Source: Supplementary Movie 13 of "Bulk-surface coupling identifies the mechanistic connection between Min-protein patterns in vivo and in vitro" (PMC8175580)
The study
The authors put purified E. coli MinD and MinE, with ATP, into wide, flat PDMS microchambers whose inner walls carry supported lipid bilayers. They vary chamber height (2 to 57 µm) and the MinE:MinD ratio (MinE 0.5 to 3 µM, MinD 1 µM) and film the proteins on the membrane. No cells are present.

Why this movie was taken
It appears to belong to a set (Movies 11 to 14) accompanying a supplementary figure of example patterns, sorted by pattern type and parameter combination. Green is MinD (Cy3) and red is MinE (Cy5), overlaid. The frame is a mosaic of square fields, apparently one per combination of height and ratio; which axis is which is not labelled. Black squares have no recording at that moment. Imaging began about 30 min after injection, with images every 30 to 60 s in general; no clock or scale bar is visible, and synchrony between panels is not stated.

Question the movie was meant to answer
How is membrane protein density arranged in each field, how does it change over time, and how do the fields differ?

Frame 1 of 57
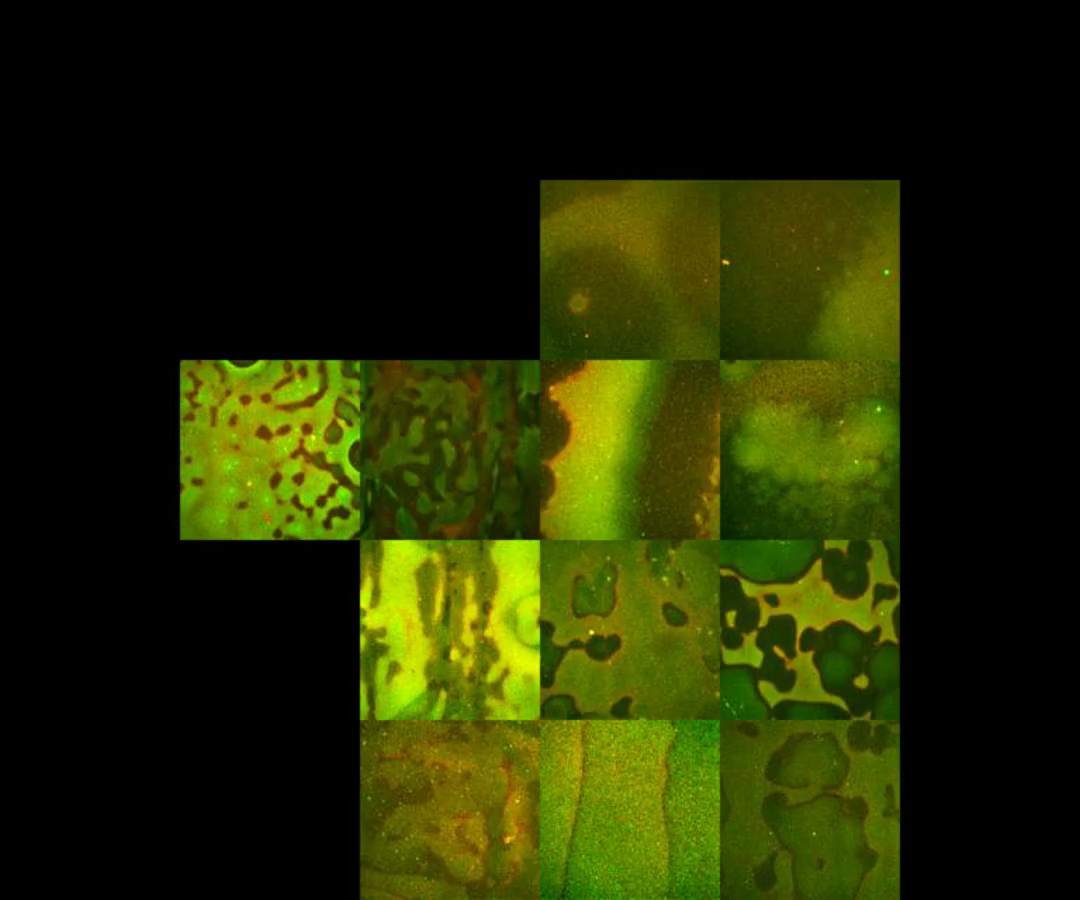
MinD and MinE are organizing themselves on flat lipid bilayers, with no cell to guide them. From other work, MinD-ATP binds membrane cooperatively and recruits MinE. MinE then triggers ATP hydrolysis, releasing MinD into solution, where it must exchange ADP for ATP before rebinding. Chamber height sets how much solution feeds each membrane and how strongly the facing membranes communicate, while the MinE:MinD ratio shifts the balance between attachment and release. The experiment asks how these two controls shape the pattern.

The proteins have already left the uniform state in most fields, as expected some 30 minutes after injection. In several, they form dense domains sharply bounded by depleted membrane, often with MinE enriched along the rim, where release is probably strongest. Some cleared patches hold MinD-dominated interiors, suggesting that MinD is rebinding ahead of MinE. One broad band grades from a diffuse MinD fringe to an abrupt MinE-rich edge, the polarity of a travelling wave; if so, it should advance toward the MinD side. Other fields hold labyrinth-like patches or only faint, blurred clouds, one with a small spot inside a depleted disc. A single frame cannot separate moving waves from standing or oscillating domains.

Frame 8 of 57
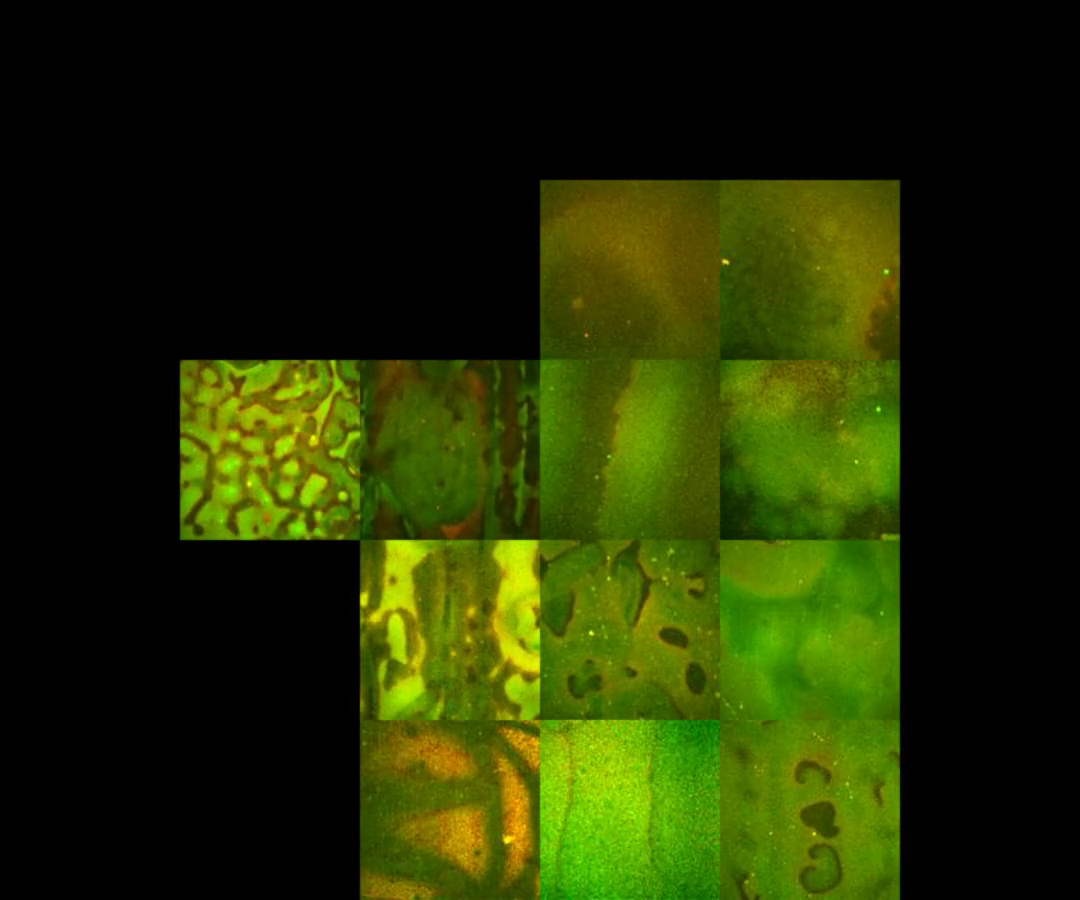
The Min proteins are cycling between membrane and solution, and the fields differ in how that cycle is coordinated. The broad band advanced toward its diffuse MinD side, with a successor following, so it is a travelling wave: MinD binds at the front and MinE probably drives release at the sharp rear, the profile known from other work (PMC3854456). In another field the small spot seems to grow into a disc and reappear every three to four frames, like a wave source. However, MinE lines the disc's outside and MinD its inside, the reverse order of the band if the disc really expands. A faster wave closing inward, sampled too rarely, fits better, with the spot as its last remnant. The blurred cloud was an oscillation phase, not a weak pattern: MinD filled the membrane, MinE-rimmed holes opened where it had loaded first, and these merged before MinD returned. The network below it, another oscillating field, also broke up and refilled with MinD twice, supporting MinD rebinding ahead of MinE.

Other fields evolve more slowly. Holes lengthen into a labyrinth, MinE-rich patches sharpen against MinD-rich surroundings, and the paired fronts creep the same way by roughly a tenth of the field. Elsewhere, release consumed the dense membrane around two refilled domains, and new depleted fronts now curl into crescents, possibly early spirals. Which control sets each behaviour cannot be read from the unlabelled axes.

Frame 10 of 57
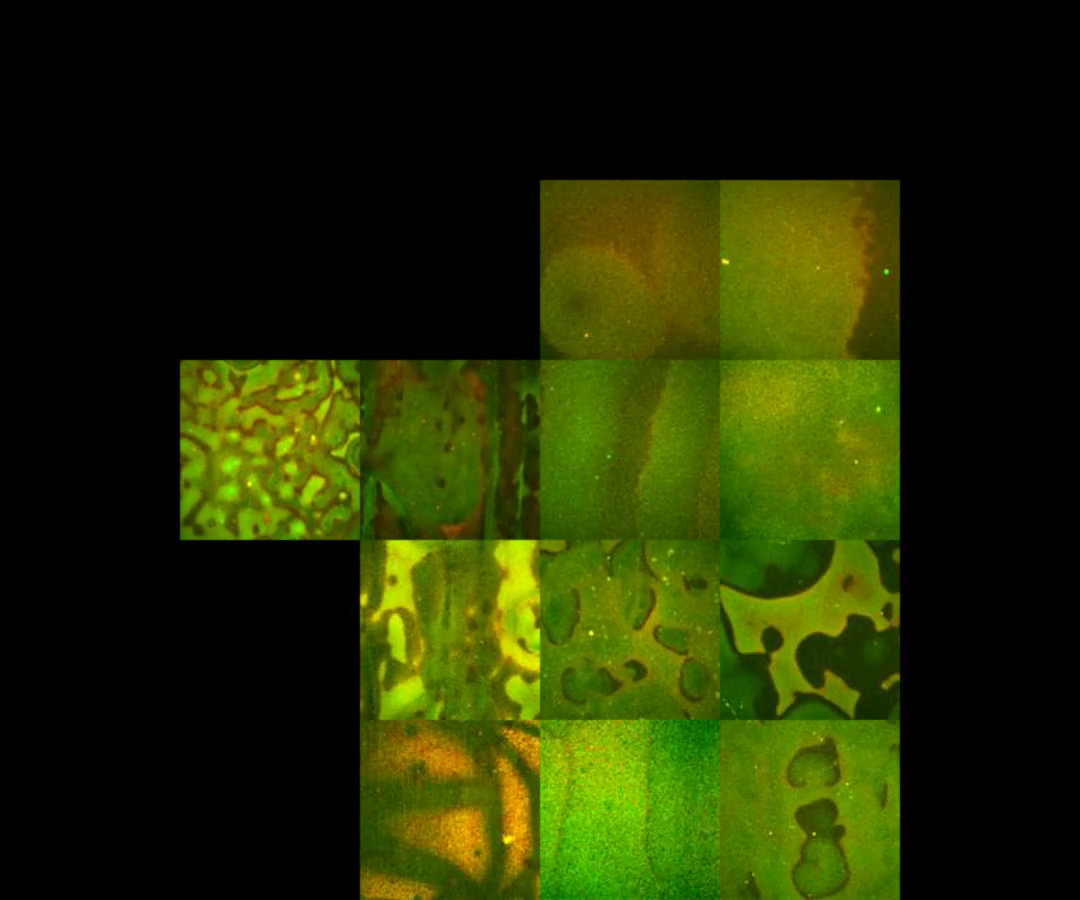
MinD and MinE run through nearly a full cycle in the fast fields. In the oscillating network field, MinE builds up in a patch of the MinD-covered membrane just before a large hole opens there, supporting MinE-driven release. The holes spread and merge within about one frame, and faint MinD already returns inside the largest, so reloading begins before the remaining dense domain has emptied. The cloud field above it has instead refilled almost uniformly.

Where crescents had formed, depletion moves outward while MinD fills behind it, turning solid holes into depleted rings. The crescents have largely closed, and one has joined a neighbouring hole, which weakens the early-spiral reading, though incomplete loops remain. The spot is followed by a broad disc, MinD-dominated and dim at its centre. If the true wave closes inward, this dim centre is membrane that MinD has not yet reached, rather than a source starting to release. In the field beside it, membrane empties and reloads from one edge, consistent with a wave, though sampling is coarse.

The MinE-rich patches and paired fronts barely change, so their turnover, if continuing, is locally balanced.

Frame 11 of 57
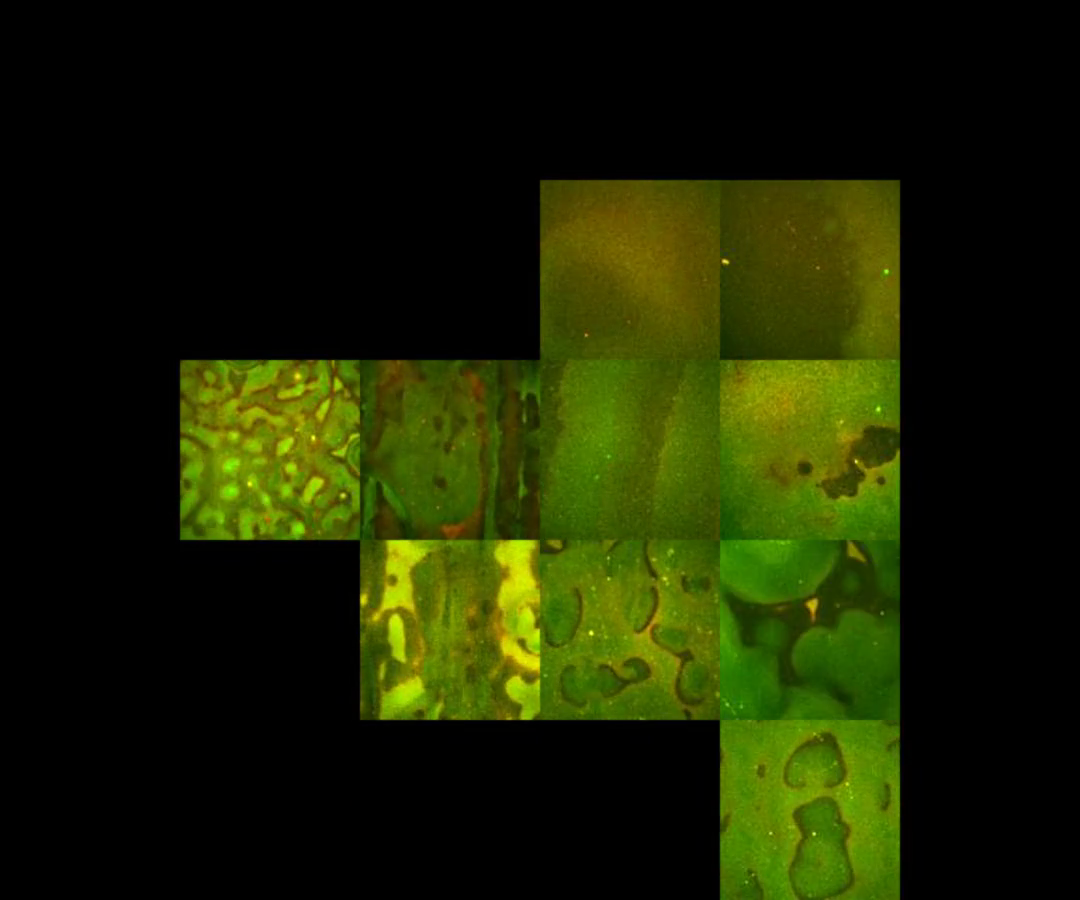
MinD and MinE complete a handover in the oscillating field: the dense domain has lost its proteins down to small MinE-rich slivers, while MinD fills the former holes as rounded lobes separated by depleted channels. Loaded and emptied regions have thus largely swapped, as expected if MinD rebinds membrane that emptied first. In the field above, holes open at or beside the spots where MinE had accumulated, again supporting MinE-driven release.

The disc field now shows a cleared centre inside a protein-rich zone. Frame by frame this looks like release spreading outward, but MinD dominates the zone's diffuse inner edge and MinE its outer part, so the zone may instead be advancing inward between images. Its neighbour has reversed, emptying where it was loaded and filling along the opposite side.

In the slower fields, depletion fronts keep expanding and joining, with MinD filling behind them. Two holes now share one depleted outline, and several arcs again have free ends. Free ends could seed spirals, but I see no rotation. The MinE-rich patches and paired fronts are simply no longer recorded.

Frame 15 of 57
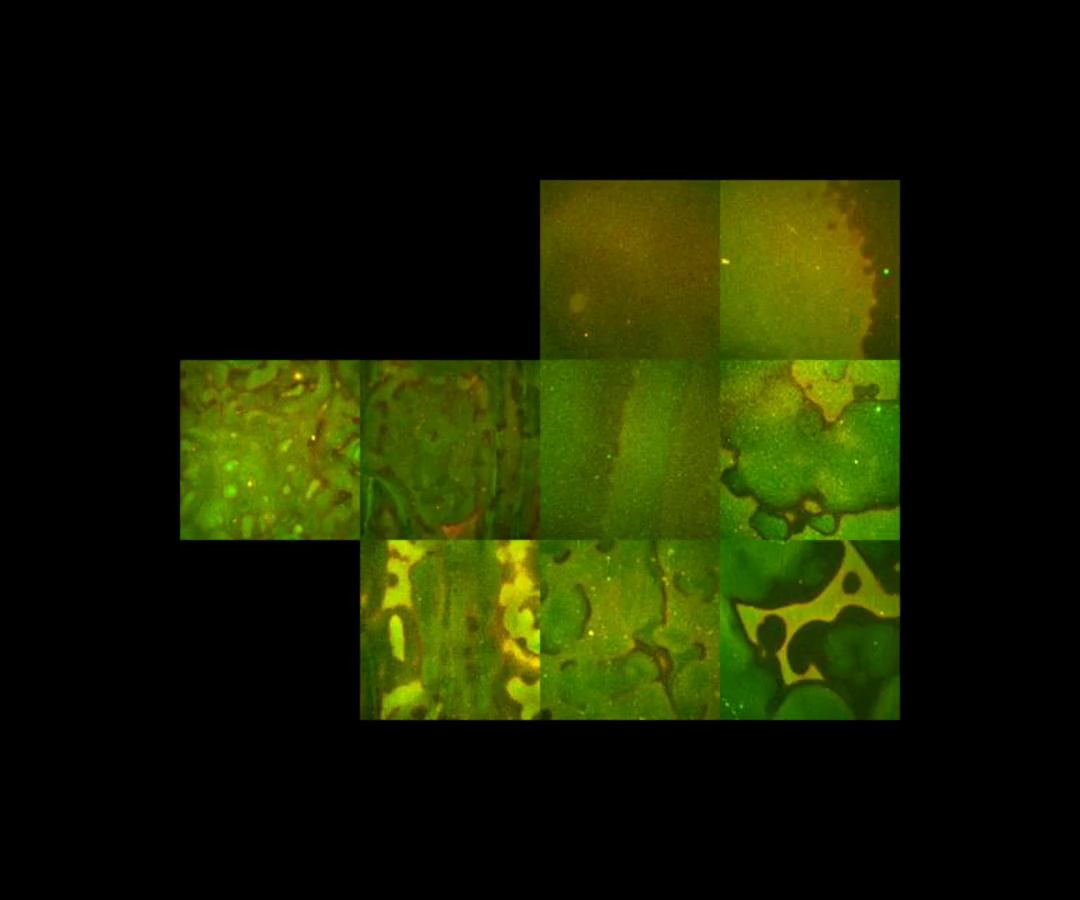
In the oscillating field, MinD and MinE complete a whole cycle in four to five frames, and the order of loading sets the order of release. MinD first closed the depleted channels and covered the membrane. MinE then built up on the older lobes, where many of the new holes opened. What remains is a MinE-edged network roughly along the former channels, which loaded last, while MinD is already returning inside the holes. Newly loaded membrane probably needs time to gather enough MinE.

The field above follows the same sequence more slowly: its holes merged and refilled with MinD behind a depleted front. The disc reappeared after three frames and its neighbour's phase after five, but both probably ran more than one cycle between these views.

In the crescent field, the rings widened around MinD-refilled centres, restoring much of the arrangement of frame 1 before recording stopped; this slow pattern therefore also recurs, after roughly a dozen frames. Elsewhere, depletion fronts trapped a strip of protein-rich membrane, consumed it and faded where they met. This suggests mutual extinction by fronts backed by recovering membrane, and still no spirals. The labyrinth lost contrast, possibly by weakening domains or by imaging. The bright domains beside a streaked, dimmer zone keep their places but are losing area.

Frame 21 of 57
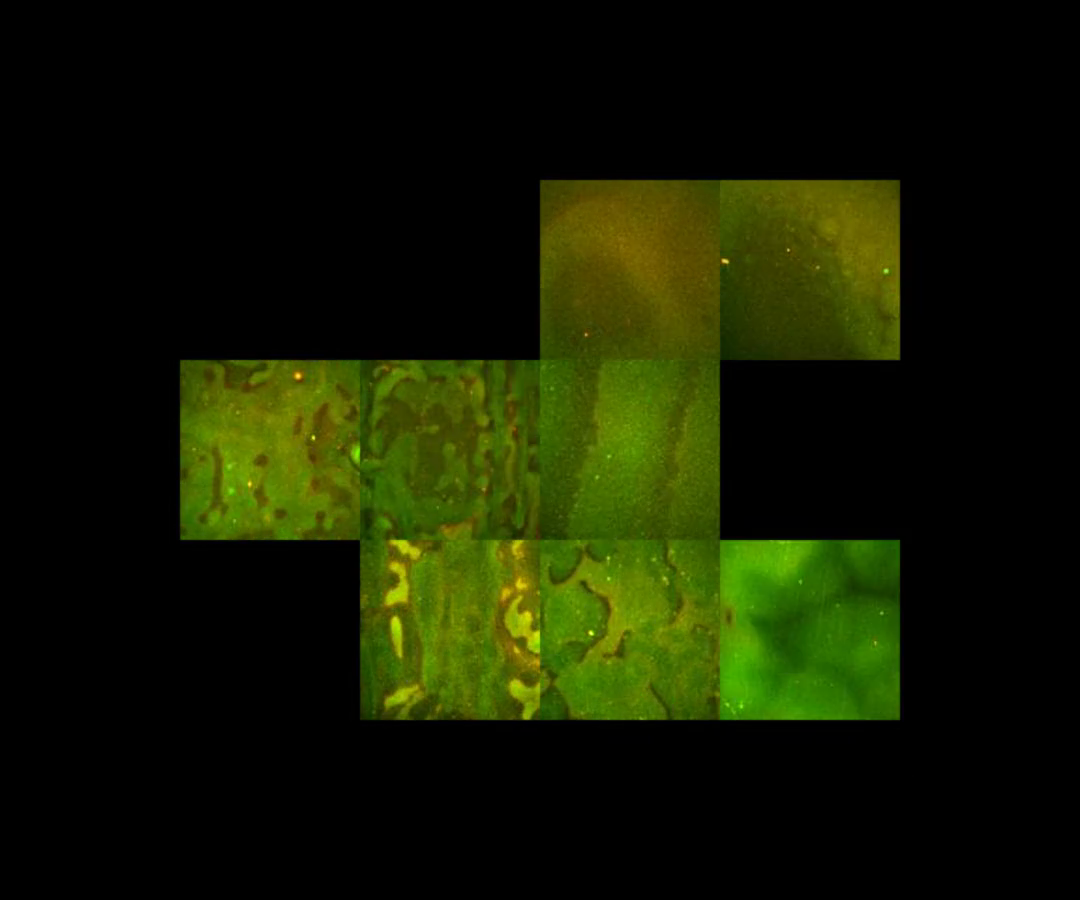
MinD and MinE now show a steady rhythm with spatial memory in the oscillating field. It reloaded, built up MinE, opened holes and shrank to slivers, returning after five frames to rounded MinD lobes. Depleted channels reappear in roughly the same places, so membrane that empties last also reloads last, carrying the pattern into the next cycle. In the field above, MinE gathered in a MinD-covered patch before holes opened beside it and spread, until recording stopped.

The disc still reappears about every three frames. In the travelling-band field, a depleted band advances at about 7% of the field per frame, down from nearly a tenth earlier, and a second follows. MinD loading behind each release zone has become almost complete, so the broad gap of the first frames is now narrow.

Slow fields are not frozen. A crescent front keeps expanding while colliding fronts dwindle to fragments, without rotation. Two low-contrast fields opened new depleted patches, arguing against simple fading. The bright domains keep eroding and fragmenting, probably because release slightly exceeds attachment at their edges.

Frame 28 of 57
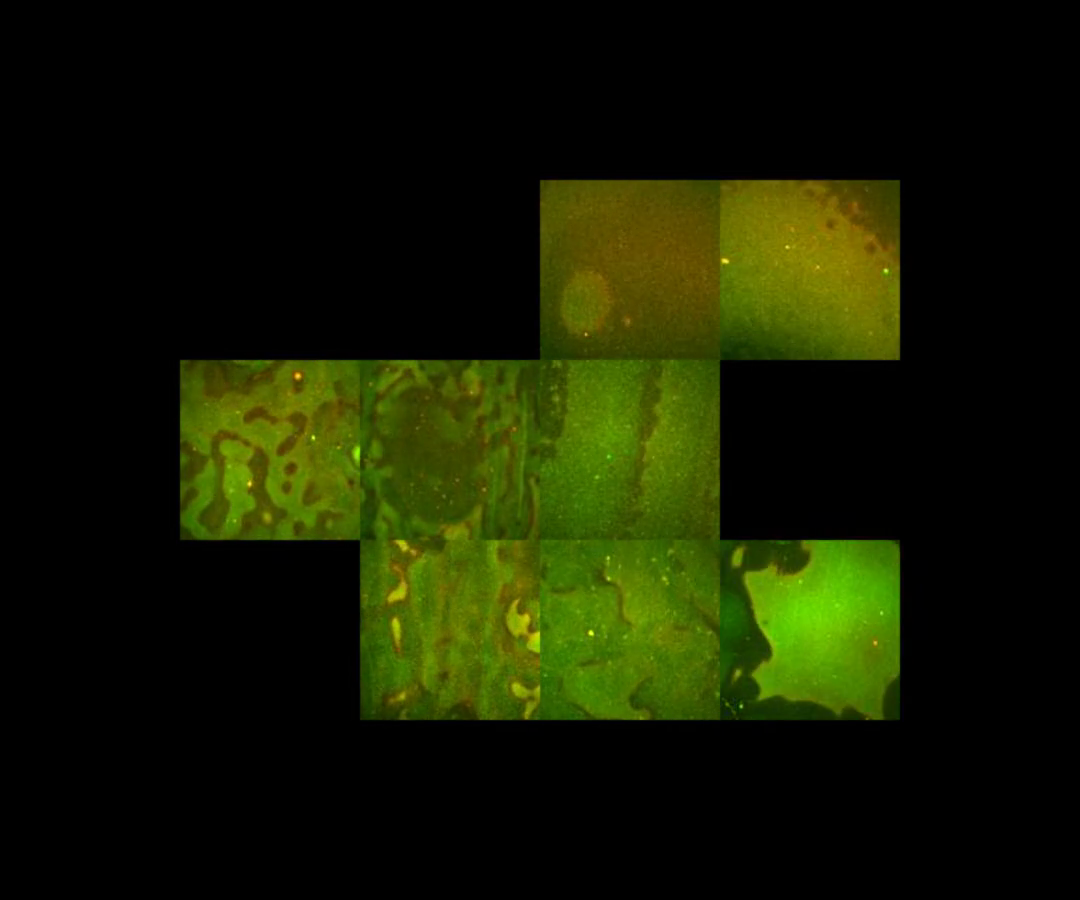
MinD and MinE repeat the oscillating field's cycle almost exactly. Holes open first at the same MinE-marked edge site and consume the older lobes, leaving the last-loaded centre dense, just as five frames ago. This reproducibility strengthens the spatial-memory reading. The disc also reappears on schedule, again after three frames.

Its neighbour is a directional wave if one cycle takes slightly under two frames: MinD and MinE load from one corner, then holes open there and release sweeps across, leaving MinE-rich fringes. This order places MinE after MinD, as in the slower fields; the same reading would make the disc a wave closing inward. The travelling bands are slower still and losing speed, now covering 4 to 5% of the field per frame: one depleted band advances as another enters behind it.

Slow fields diverge. Holes lengthen and join into a labyrinth, while another field's central domains vanish, clearing a rounded area. Bright domains keep eroding, probably through net release. Elsewhere, depletion fronts shorten and thin as MinD fills behind them; one end is hooked, but I see no sustained rotation.

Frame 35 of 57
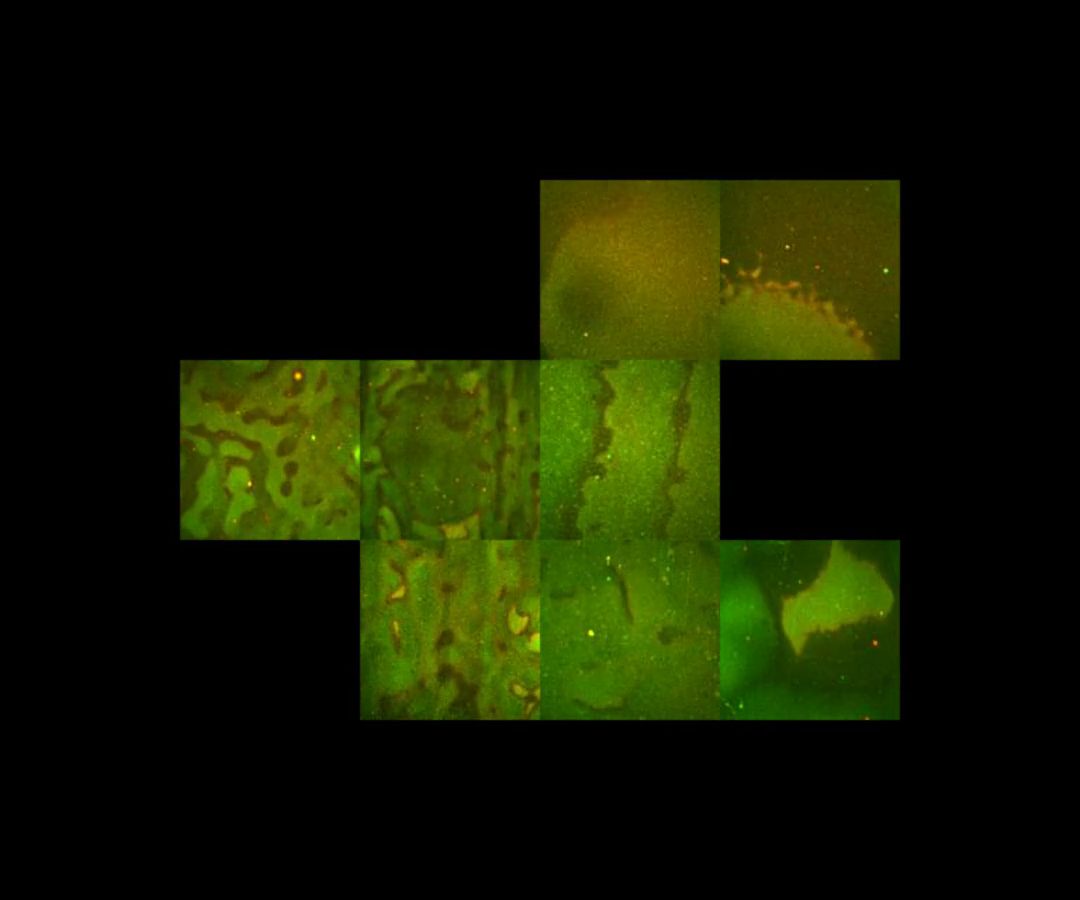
MinD and MinE keep cycling in the oscillating field, but each cycle now takes between five and six frames instead of five. The dense domain shrank to MinE-rich slivers, MinD reloaded the membrane in lobes, and the edge holes reopened a little late. The current remnant survives where the last slivers formed, so spatial memory persists. The disc still reappears about every three frames, and its neighbour again empties corner to corner behind a MinE-rich, perforated edge.

In the travelling-band field, both depleted bands advance the same way while MinD refills behind them, which confirms sustained travelling waves. They keep slowing, to about 3% of the field per frame for the leading band.

Among the slow fronts, a faint MinE-rich patch preceded a new small hole, suggesting that MinE-driven release also starts locally here. The crescent dwindled and still nothing rotates. In the labyrinth, depleted channels cut a dense domain into pieces, so it is still remodelling, and MinD returns across the rounded area that had cleared. The eroding bright domains lose more area while depleted patches grow beside them, consistent with continued net release.

